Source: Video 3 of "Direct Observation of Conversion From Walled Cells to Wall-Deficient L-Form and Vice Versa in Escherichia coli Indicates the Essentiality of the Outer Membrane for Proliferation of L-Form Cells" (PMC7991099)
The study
The authors use a microfluidic device to watch live E. coli while drugs that block peptidoglycan (cell wall) synthesis are added and removed, and ask what the outer membrane and physical confinement contribute to the cells' behaviour.

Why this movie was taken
It tests two drugs in succession on one population. Wild-type E. coli BW25113 are trapped under a 0.7 µm high ceiling in sucrose- and magnesium-containing (hypertonic) NB/MSM medium, under nitrogen (anaerobic). Medium schedule: fosfomycin (+Fos) for 8 h, no Fos for 10 h, penicillin G (+PenG) for 8 h, no PenG for 10 h; the label at top right gives the current condition. Single panel, phase contrast, no fluorescent marker. Images every 10 min; the printed clock (hour:min) runs from 00:00 to 36:00. The scale bar is 5 µm in the matching figure; its length is not printed in the movie. The paper says dark square-like structures in such images are braces of the device plate, not cells.

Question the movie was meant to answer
How do cell shape, growth and survival behave across two successive rounds of adding and removing a wall-synthesis inhibitor?

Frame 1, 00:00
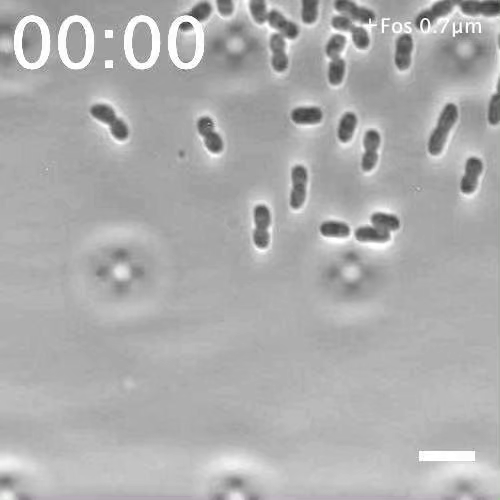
These are wild-type E. coli, each bounded by an inner membrane, a thin peptidoglycan wall and an outer membrane. The wall holds the cell as a rod against turgor. It must be cut and extended continuously for the cell to elongate, and built inward at mid-cell by the FtsZ-directed divisome for it to divide. Fosfomycin blocks MurA, the first committed step of precursor synthesis. Penicillin G acts later, on the penicillin-binding proteins that crosslink the strands. In ordinary medium either drug usually leads to lysis as hydrolases open a wall that is no longer repaired. Here sucrose lowers the net turgor, magnesium helps stabilise the outer membrane, and anaerobic conditions probably limit the oxidative damage known to hinder L-form growth. The experiment asks whether cells survive and grow with a failing wall under a 0.7 µm ceiling, and whether they can rebuild a rod once each drug is removed.

Fosfomycin is already on, but the cells still have the shape set by their existing wall: they are smooth, evenly phase-dark rods, with no bulges or pale ghosts. Many are constricted at mid-cell or still paired end to end, so the population was actively dividing when the drug arrived. They look rather broad for E. coli, perhaps because the low ceiling flattens them.

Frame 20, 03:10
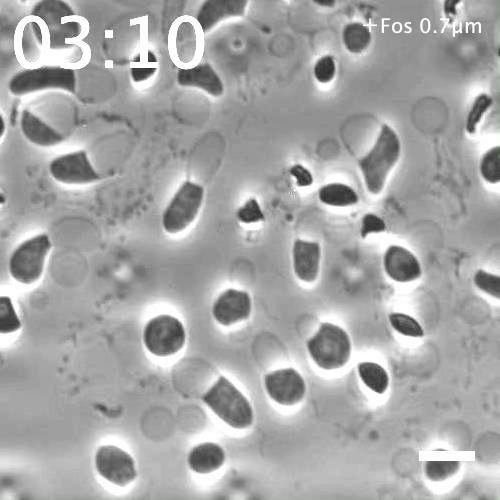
Fosfomycin has now cost the cells their rod shape, but not at once. For the first 40 minutes they kept elongating and separating, presumably on precursors already made. Between 00:50 and 01:00 they swelled into lobed forms, many apparently bulging near mid-cell, where hydrolases probably went on cutting septal wall that could not be rebuilt. By 01:40 the lobes had merged into broad, irregular cells much larger in area than the starting rods, so growth outlasted wall-controlled shape.

The envelope layers begin to separate while cells are still lobed. Small pale blebs appear on their flanks from about 01:20, and by 02:00 many cells carry one. The dense cytoplasm then draws to one side, often with a sharp flat or concave edge, while a thin-walled pale dome balloons beside it. This is probably outer membrane around an expanded periplasm, no longer tethered through Braun's lipoprotein to an intact wall.

Survival is mixed: shrunken dark remnants, some present by 01:00, and debris indicate deaths, and the free pale discs could be lysed ghosts or shed outer-membrane vesicles. Cells now scattered across formerly empty space were probably displaced by flow or crowding. Obvious L-form proliferation is not yet evident.

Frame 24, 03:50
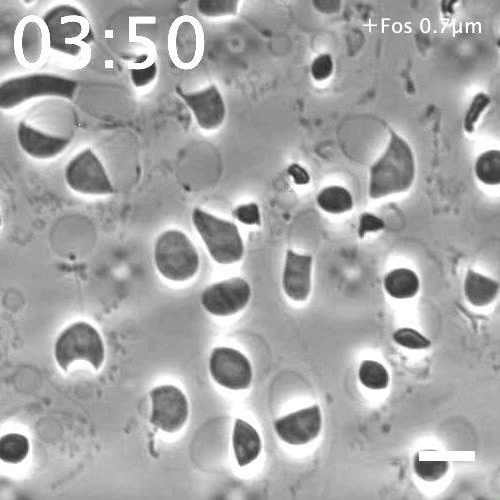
The outer membrane and cytoplasm keep separating under fosfomycin, but the separation is still being remodelled. In one central cell the dome enlarges while the cytoplasm becomes a flat-faced half-disc, with sharp corners where the inner membrane meets the outer one. A flat or concave face implies the periplasm is pushing back about as hard as the cytoplasm, possibly because solutes trapped there draw in water.

Some cells apparently escape this compartment. One tapering cell stays joined to its dome until 03:30, then appears as a smooth oval at 03:40 with a round, pale disc left where the dome was. That favours shed outer membrane as the source of at least some free discs. Another cell rounds up away from its disc, then shows a deep new notch by 03:40.

Responses differ: a domed cell broadens markedly, suggesting continued growth, one keeps its rod-like body, perhaps on residual wall, and the shrunken dark remnants stay inert. Cells drift through, but no clear division is visible.

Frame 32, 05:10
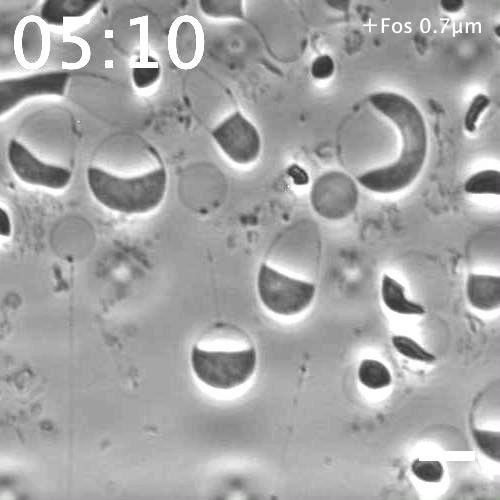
Under fosfomycin the surviving cells keep growing without dividing, and the cytoplasm is now reshaped by the swollen periplasm. The large wedge-shaped cell bends round its pale compartment, concave by 04:20 and a long C by 05:10. Its neighbour across the field broadens from a wedge to a half-moon, so these are live cells making membrane and cytoplasm, not plasmolysed remnants. The cell that had kept a rod-like body has also widened into a half-disc, suggesting that whatever wall held its shape has failed.

A cell drifting through the centre changes from round to half-domed between 04:00 and 04:30, so separation is still starting in some cells.

Other cells fare worse. One compact, dense cell turns into a uniform grey disc between 04:40 and 05:00, probably by leaking its contents, while two others are pressed into slivers.

Most cells missing from the centre probably drifted away. Domes mostly face the same way and fine threads, perhaps membrane tethers, trail along the drift, suggesting that flow pulls on partly anchored envelopes.

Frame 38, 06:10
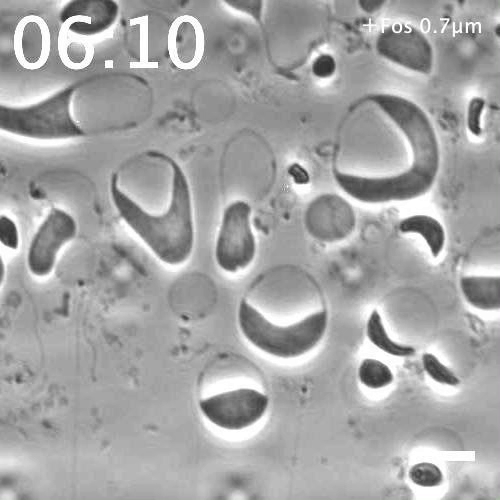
Surviving cells go on growing without dividing under fosfomycin, and the balance between cytoplasm and swollen periplasm now differs from cell to cell. In the half-moon cell the cytoplasm extends along both sides of the pale compartment, becoming J-shaped by 05:40 and a deep U by 06:10, while the C-shaped cell lengthens its lower arm. The central cell broadens and its inner face turns from nearly flat to concave. The cell below it goes the other way: its face bulges into the dome by 06:10, so its cytoplasm has probably gained pressure relative to the periplasm.

Two more cells appear to be leaving their domes, probably in different ways. One narrows from 05:30 and by 06:10 hangs as a pin-shaped body below a faint dome whose outline is still whole, so it has probably slid out through the neck of the dome rather than torn it. The leftmost changes abruptly between 06:00 and 06:10 from a crescent to a bean beside faint, broken outlines and debris. Its outer membrane probably did tear, releasing the periplasmic pressure.

The grey disc and compact remnants stay inert, and one sliver thins further.

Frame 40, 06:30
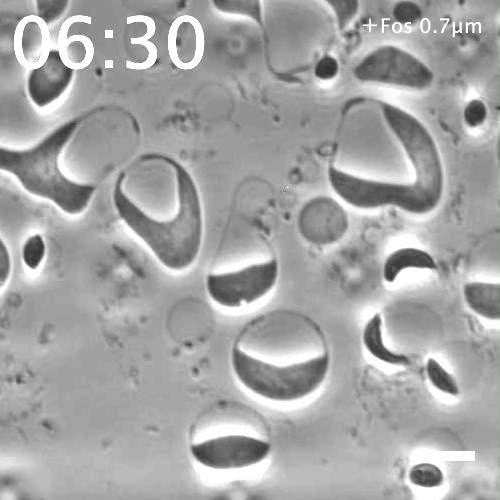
Under fosfomycin, the surviving cells keep growing and remodelling their separated envelopes, while one cell dies abruptly. The pin-shaped cell below its faint dome rounds up by 06:20, then by 06:30 has become a flat-faced half-disc under a new pale compartment, with part of the old outline trailing behind. It probably stayed inside outer membrane continuous with the dome, so periplasm could swell again within about ten minutes.

The central cell widens, its inner face becoming a shallower V, while the tapering cell at left spreads its cytoplasm into a fork around its dome. The C-shaped cell gains a notch on its outer edge, but no division follows.

The compact cell beside the crescent is intact at 06:20 and replaced by granular debris at 06:30, which suggests lysis. The bean-shaped cell vanishes by 06:20; lysis and drift cannot be distinguished.

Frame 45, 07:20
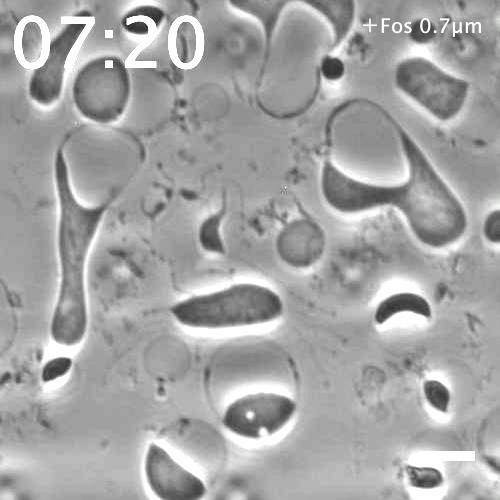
Under fosfomycin the cells are still growing without separating, and their shapes now behave like membrane bags rather than walled cells. The forked cell at left projects two lobes by 06:50, but has a single long tail by 07:00, still anchored to its dome. The lobes probably merged or one retracted, helped by flow, as a rigid wall would not allow. The C-shaped cell pushes out a broad lobe beyond its deepening notch, yet its cytoplasm stays continuous, so this is not yet division.

The former pin-shaped cell, recognisable by its basal notch, has moved into the vanished central cell's place. Its inner face bulges into an enlarged dome, while a small bright inclusion, perhaps a vacuole of trapped periplasm, grows. Its cytoplasm then shrinks and rounds by 07:20.

Losses continue: the crescent beside its disc is gone by 07:00. The U-shaped cell disappears between 07:10 and 07:20, as threads, debris, a small tailed body and a spindle-shaped cell appear nearby. It may have burst or escaped its dome, but these frames cannot show which.

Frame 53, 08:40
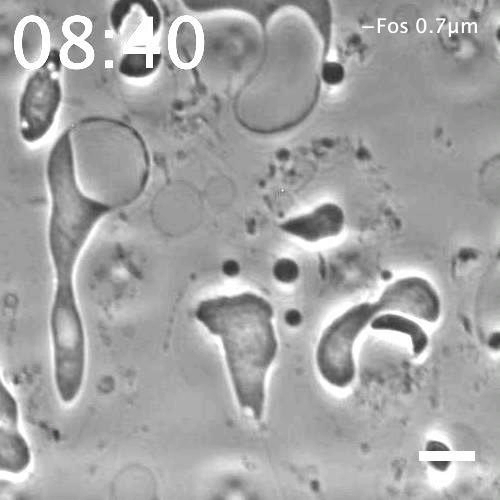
Fosfomycin is withdrawn by 08:10, but no cell has regained a rod by 08:40. Recovery is likely to lag, because fosfomycin inactivates MurA covalently, so cells need fresh enzyme, then precursors and a wall to build on.

The large C-shaped cell draws its outer lobe into a point by 08:10, and by 08:30 its dome has collapsed into an arc of granules, probably outer-membrane fragments. A dumbbell-shaped cell, a teardrop body and several small dense spheres lie nearby. They are probably pieces of its cytoplasm, making this the clearest sign so far of L-form-like fragmentation, though some could have drifted in. The dumbbell's neck thins by 08:40 but is not visibly cut. Whether the small spheres are viable is unknown.

The spindle-shaped cell expands into a ragged, tailed triangle, growing without rod control. The anchored cell at left elongates and narrows at its waist, still joined to its dome. The crescent keeps its size until the dumbbell arrives against it, and is then bent, consistent with an inert remnant.

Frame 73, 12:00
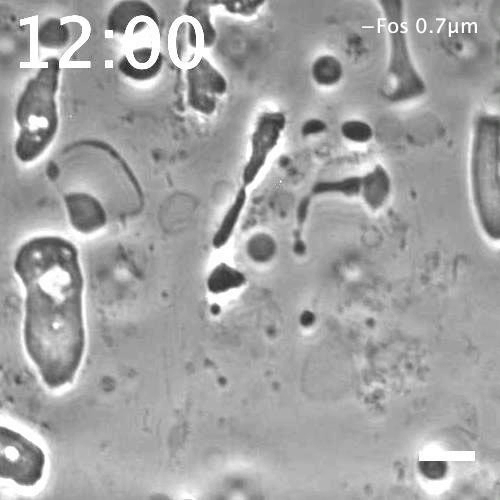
Four hours after fosfomycin was withdrawn, cells are growing and dividing by irregular scission, without wall-guided rod shape. The anchored cell at left is cut twice: its long waist severs between 08:50 and 09:00, and by 09:20 the remaining body has left the dome, which now has only a small stump beside it. The detached body enlarges and by 12:00 has large bright inclusions, likely vacuoles. The stump also grows, then becomes a bead and a larger piece, so even a small cytoplasmic fragment can be viable.

The dumbbell parts by 09:00 and its lower half becomes egg-shaped. The central teardrop rounds up and pales by 09:10, becomes a crescent by 10:30 and a bent tube at 11:30, and by 12:00 is a hammer-shaped cell with a thin beaded tail. Beside it, an elongated cell that drifted in at about 09:50 stretches and pinches off a rounded daughter by 11:00, then narrows into a beaded chain by 12:00. Such tubulation suits L-form proliferation, in which excess membrane may stand in for the divisome, although FtsZ's role in dividing E. coli L-forms is debated (PMC11589767). Flow may help here too.

The small spheres enlarge and pale by 09:50, suggesting growth or swelling. The egg-shaped cell is gone at 12:00, leaving a faint outline that suggests lysis.

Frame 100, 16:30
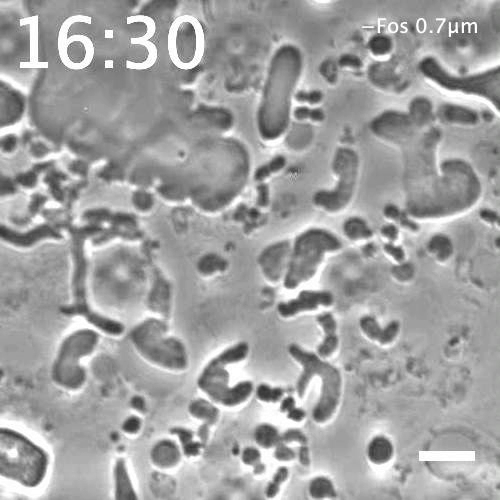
With fosfomycin gone, the population has shifted from survival to rapid proliferation, mostly by wall-poor fragmentation. The beaded chain has severed by 12:10 and its pieces round up, so those constrictions did become separations. Its upper piece stays bean-shaped until 15:00, then becomes a smooth, rod-like body far wider than a normal rod. From 16:00 to 16:30 it lengthens by about a fifth while narrowing at almost constant area, so it is probably being stretched rather than growing as a walled rod.

The stump spreads across the lower half of its dome by 13:20, spills out below it from 13:40 and then becomes a huge, lobed sheet. Membrane and cytoplasm synthesis thus outrun division, with the ceiling probably flattening the excess. The hammer-shaped cell broadens, then divides into lobes and many small bodies, most rapidly after 14:20. Its tail has already shed a row of small bodies that keep dividing.

By 16:30 paired beads and short chains are common, and a branched arm of nearly rod-like width runs along the left brace. Regular constrictions could mean that FtsZ-directed division is returning in small cells, though membrane beading would look similar. The large vacuolated cell spreads at 14:10 and is replaced at 14:20 by faint granular debris, which favours lysis over drift.

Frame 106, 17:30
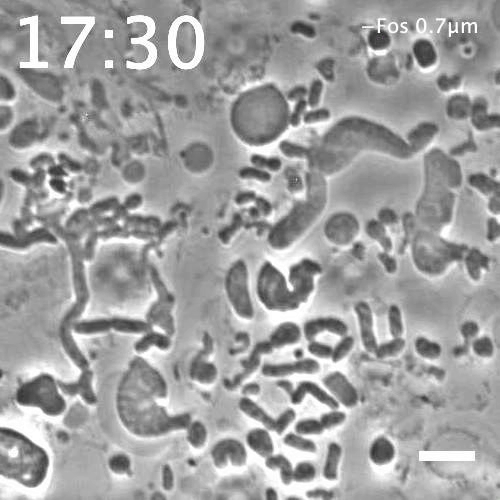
With fosfomycin gone for over nine hours, part of the population is returning to walled growth. Small beads and short chains give rise to narrow, straight-sided rods, many constricted at mid-cell. A V-shaped cell becomes three rods set end to end by 17:30, and beads near the large disc elongate into rods too. Consistent width implies that wall synthesis is again guiding elongation and probably FtsZ-directed division; membrane beading alone would not explain it.

Large cells lag, perhaps because a wide body gives rod-building and division machinery poor geometry. The lobed cell at right thins into an arched tube and splits by 17:30, while the bent, mottled cell below the brace pinches off a small body.

The broad rod-like cell rounds into a disc between 16:30 and 16:40, with the same paired beads still beside it, so no stiff wall was holding its elongated shape. Reversion can apparently fail: one lengthening small cell becomes a tailed bulb. The giant sheet vanishes in the same ten minutes, leaving debris that suggests lysis. In other work many E. coli L-forms made with fosfomycin also lysed as they resumed wall synthesis (PMC11589767).

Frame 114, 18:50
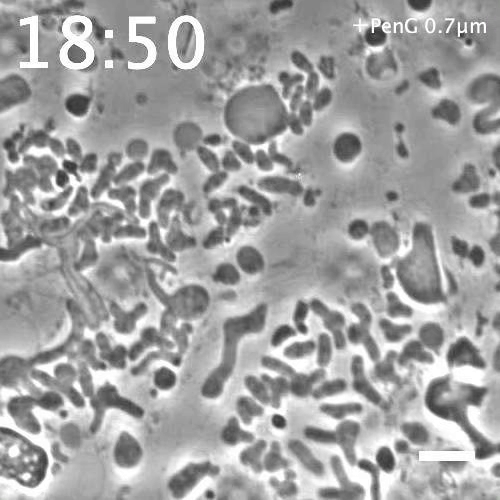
Penicillin G has now begun to undo the rods' recovery. Until about 18:00 the rods kept elongating, constricting and separating, filling the lower cluster and the field around the left brace. After the switch to PenG, shown by 18:10, most still look straight-sided through 18:40, and growth continues. By 18:50 many have acquired knobs, forks or three-lobed outlines, often near mid-length, while some remain rod-like.

Penicillin G blocks transpeptidases, so hydrolases probably open the wall where septa were being built. Other work on beta-lactams in E. coli also describes futile cycles of strand synthesis and degradation (PMC5549755). The delay resembles that under fosfomycin. This response supports the earlier reading that these rods had regained a working wall.

Wall-poor giants change shape before and after the switch alike: the arched tube stretches and thins by 18:20, and a bent cell in the centre lengthens by 18:50. The mottled cell below the brace is gone by 17:40, by lysis or drift. The large disc stays unchanged, apparently inert.

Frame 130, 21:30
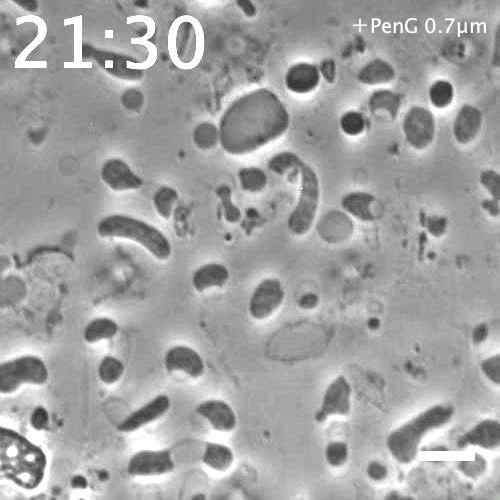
Penicillin G is taking the reverted rods down the same path as fosfomycin: bulging first, then separation of cytoplasm from outer membrane. By 19:20 most have become triangular or lobed, and at 19:40 many swollen bodies still carry narrow, rod-width arms. These arms probably keep older, already crosslinked wall, while hydrolases open sites of new synthesis that cannot be repaired. The arms become rarer as survivors turn oval, bean-shaped or curved.

A round cell, probably never a rod, is already notched by 19:30. Among the bulging cells, flat or concave faces appear from about 20:00 to 20:20, and by 21:30 several are half-moons beside pale domes, one dome apparently shared by two bodies. Because these drugs block different steps, periplasmic swelling probably follows from wall loss itself rather than either drug's chemistry.

The dense clusters thin between 19:40 and 20:40. Debris and an empty envelope, present from 19:40, indicate some lysis, but flow probably removed many cells. The large disc, which I called inert, becomes oval by 21:10, so it is at least deformable.

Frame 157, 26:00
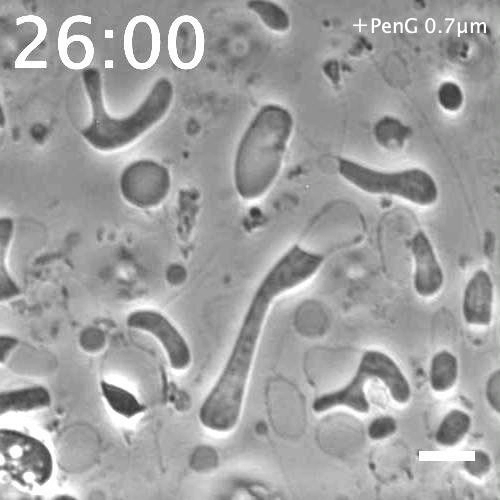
After nearly eight hours of penicillin G, surviving cells enlarge and lengthen without regaining rods or clearly dividing, and periplasmic swelling is widespread. By 26:00 many cells carry large pale domes, and empty envelopes are common, consistent with shed outer membrane or lysis.

The long central cell is probably the one seen at 25:20. Its dome barely moves while its body becomes about half again as long and thins in the middle within 40 minutes. That is probably flow pulling a wall-poor body away from an anchored envelope, as well as growth. A neighbour forks around two pale compartments. In a spindle-shaped cell the dome expands while the cytoplasm stays compact, dark and sharp-cornered, so the periplasm is probably squeezing it.

The dark sphere beside the large disc widens and pales steadily into a flat grey disc, through growth, swelling or leakage. The large disc lengthens and narrows with little area gain, suggesting deformation. Turnover through the field is high, so losses cannot be separated from drift.

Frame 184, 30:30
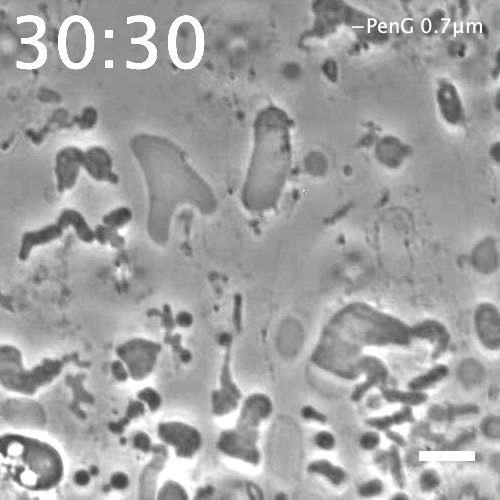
With penicillin G withdrawn by 26:10, the population turns from enlargement to fragmentation, and now shows early signs of rod recovery. The long central cell stretches further and by 26:30 its thin neck has broken into beads, leaving a stump in the old dome while the rest slides away. Domes and flat-faced half-moons are still present at 26:40, but by 27:30 cells develop knobbed, lobed edges, and from about 27:50 small dense beads and short chains multiply. Swollen domes become rarer, perhaps because new wall is tethering the outer membrane again, although the large lobed cell still has one.

From about 30:00 short, narrow rods lie among the beads, and by 30:30 the lobed cell extends narrow, branching arms, suggesting that wall synthesis guides growth locally before the main body is reshaped.

This is faster than after fosfomycin, when comparable beads and chains became common only after about eight hours. Elsewhere, E. coli L-forms also reverted more often after penicillin G than after fosfomycin, 18.4% against 3.0% (PMC11589767). Precursor synthesis that was never blocked, or residual wall, could explain this.

Recovery is uneven. The long-lived large disc shortens to a bean near 28:50 and is again a broad, rod-like body by 29:30, without dividing, and a pale giant bends without fragmenting, so both probably deform passively.

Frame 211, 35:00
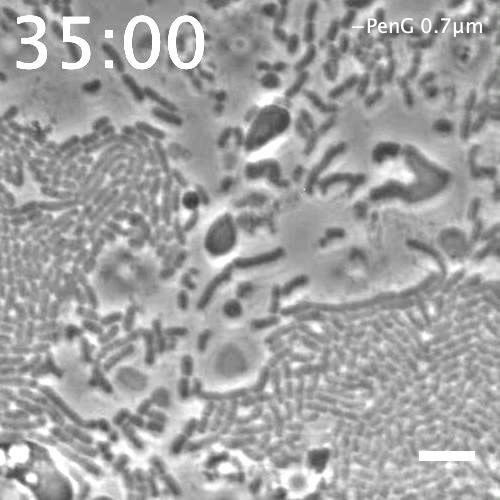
With penicillin G gone, the survivors have returned to walled growth, and their descendants now dominate. By 31:20 beads and lobed cells are giving way to narrow rods. The large lobed cell resolves unevenly: its arms become segmented chains by 31:20 to 32:00, while its broad body splits at 31:30 and slides away as wide, pale pieces. By 32:40 rods occupy its former area, probably partly its progeny. Rods then pack into colonies by 34:20, aligning side by side and curving in whorls, as stiff rods do when elongation and division push them together under a ceiling.

Sustained width and repeated division indicate that the elongation machinery and FtsZ-directed divisome work again. The apparent length of packed rods varies between neighbouring frames with focus, so no change in their size is secure. The lower-left group loosens, probably by displacement.

The long-lived large body, which I thought only deformed passively, narrows at its waist by 32:40 and is still joined at 34:40. By 34:50 two dark bodies lie along its former axis, so it probably divided within those ten minutes, long after its neighbours became rods. Another giant at right remains lobed, so reversion is still uneven.

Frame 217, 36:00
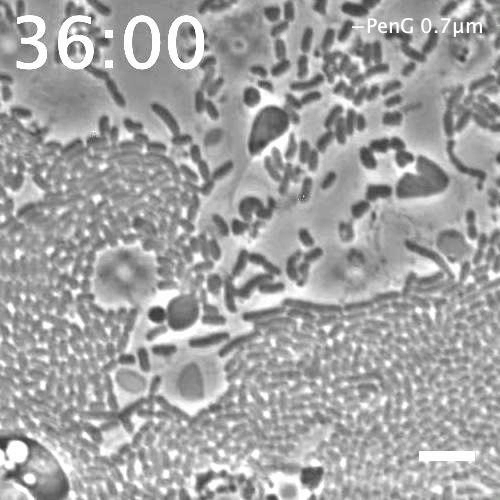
Walled cells now finish recolonising the chamber, and one of the last wall-poor giants is resolving through its arms. Both extensions of the lobed giant at right constrict from 35:10 and have separated from its body by 35:30, then divide into short, rod-width bodies, leaving a compact wedge. Wall-guided division therefore probably succeeds first in narrow extensions, as I suggested at 30:30.

The dense colonies expand and close most of the gap between them, pushing the grey discs along. Packed cells look like short dots from 35:20, but this appears within one ten-minute step as the focus changes, and the same look came and went between 34:00 and 34:20. Well-separated rods keep a typical length of 1.5 to 1.7 µm, so there is no good evidence that division has begun to outpace elongation; packed rods may also be tilted toward the viewer.

Recovery remains incomplete. One tapered body keeps its shape and the other drifts and rounds up, neither forming a rod. Overall, both drugs cost shape rather than all viability, and a surviving minority rebuilt a rod population twice.

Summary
E. coli keeps its rod shape because peptidoglycan restrains turgor and guides elongation and division. Fosfomycin left existing walls intact at first, but by 01:00 the cells bulged, and from about 01:20 pale blebs appeared and the cytoplasm pulled away beneath a swollen periplasm. Survivors kept growing without clear division, and others lysed or were lost from view. At 06:10 the cytoplasm formed half-moons and U shapes around these compartments.

After withdrawal (label changed by 08:10), cells fragmented by 08:30, then tubulated and beaded by 12:00. They proliferated by irregular scission until narrow, dividing rods appeared by 17:30. Penicillin G (by 18:10) bulged these rods by 18:50; flat or concave faces followed from about 20:00 and half-moons with pale domes by 21:30. Enlargement without clear division lasted to 26:00.

After the second withdrawal (by 26:10), fragmentation led to beads from about 27:50, first rods from 30:00 and packed rod colonies by 34:20–36:00. A few wall-poor giants persisted. Drift limits lineage tracking throughout.

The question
The movie answers this clearly for shape and growth, and partly for survival. Both drugs caused the same sequence: delayed bulging (01:00; 18:50), separation of cytoplasm from outer membrane (from 01:20; from about 20:00), and enlargement without clear division (06:10; 26:00). Removal was followed by irregular scission (09:00–12:00; 26:30–29:00) and then rods (17:30; 30:00–34:20), so wall-guided growth returned twice. The rods' response to PenG supports their having regained a penicillin-sensitive wall.

Debris and empty envelopes show some death, but flow prevents counting it. The movie cannot exclude incoming cells or resistant mutants, and without a drug-free or unconfined control it cannot show what confinement contributes.

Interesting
1. Rods returned about nine hours after fosfomycin but within four to five after PenG. In another movie of the study, with each drug given alone, beads also returned sooner after PenG (about five hours) than after fosfomycin (about eight), and other work found that 18.4% of PenG L-forms but 3.0% of fosfomycin L-forms reverted (PMC11589767). The drug difference is therefore fairly secure. Intact precursor synthesis or residual wall could explain it. Beads came back faster here, within two hours of removing PenG, so the shorter exposure or the first round may also matter. Reversing the drug order and following fluorescent D-amino acid incorporation would test it.

2. Reversion appeared first in small bodies and narrow arms (17:30, 30:30, 36:00), while giants lagged. Narrow geometry may help the MreB and FtsZ machineries organise. I am moderately confident of the pattern, less of the mechanism. Tagged MreB and FtsZ in cells of controlled width would test it.

3. Flat or concave cytoplasm (06:10) implies that the periplasm can balance or exceed cytoplasmic pressure. Trapped solutes are a likely cause, though inner-membrane tension and flow may contribute. The shapes are clear, the cause uncertain. Periplasmic and cytoplasmic fluorescent proteins, osmotic shifts and stopped flow would separate these, and an outer-membrane label would identify the dome.

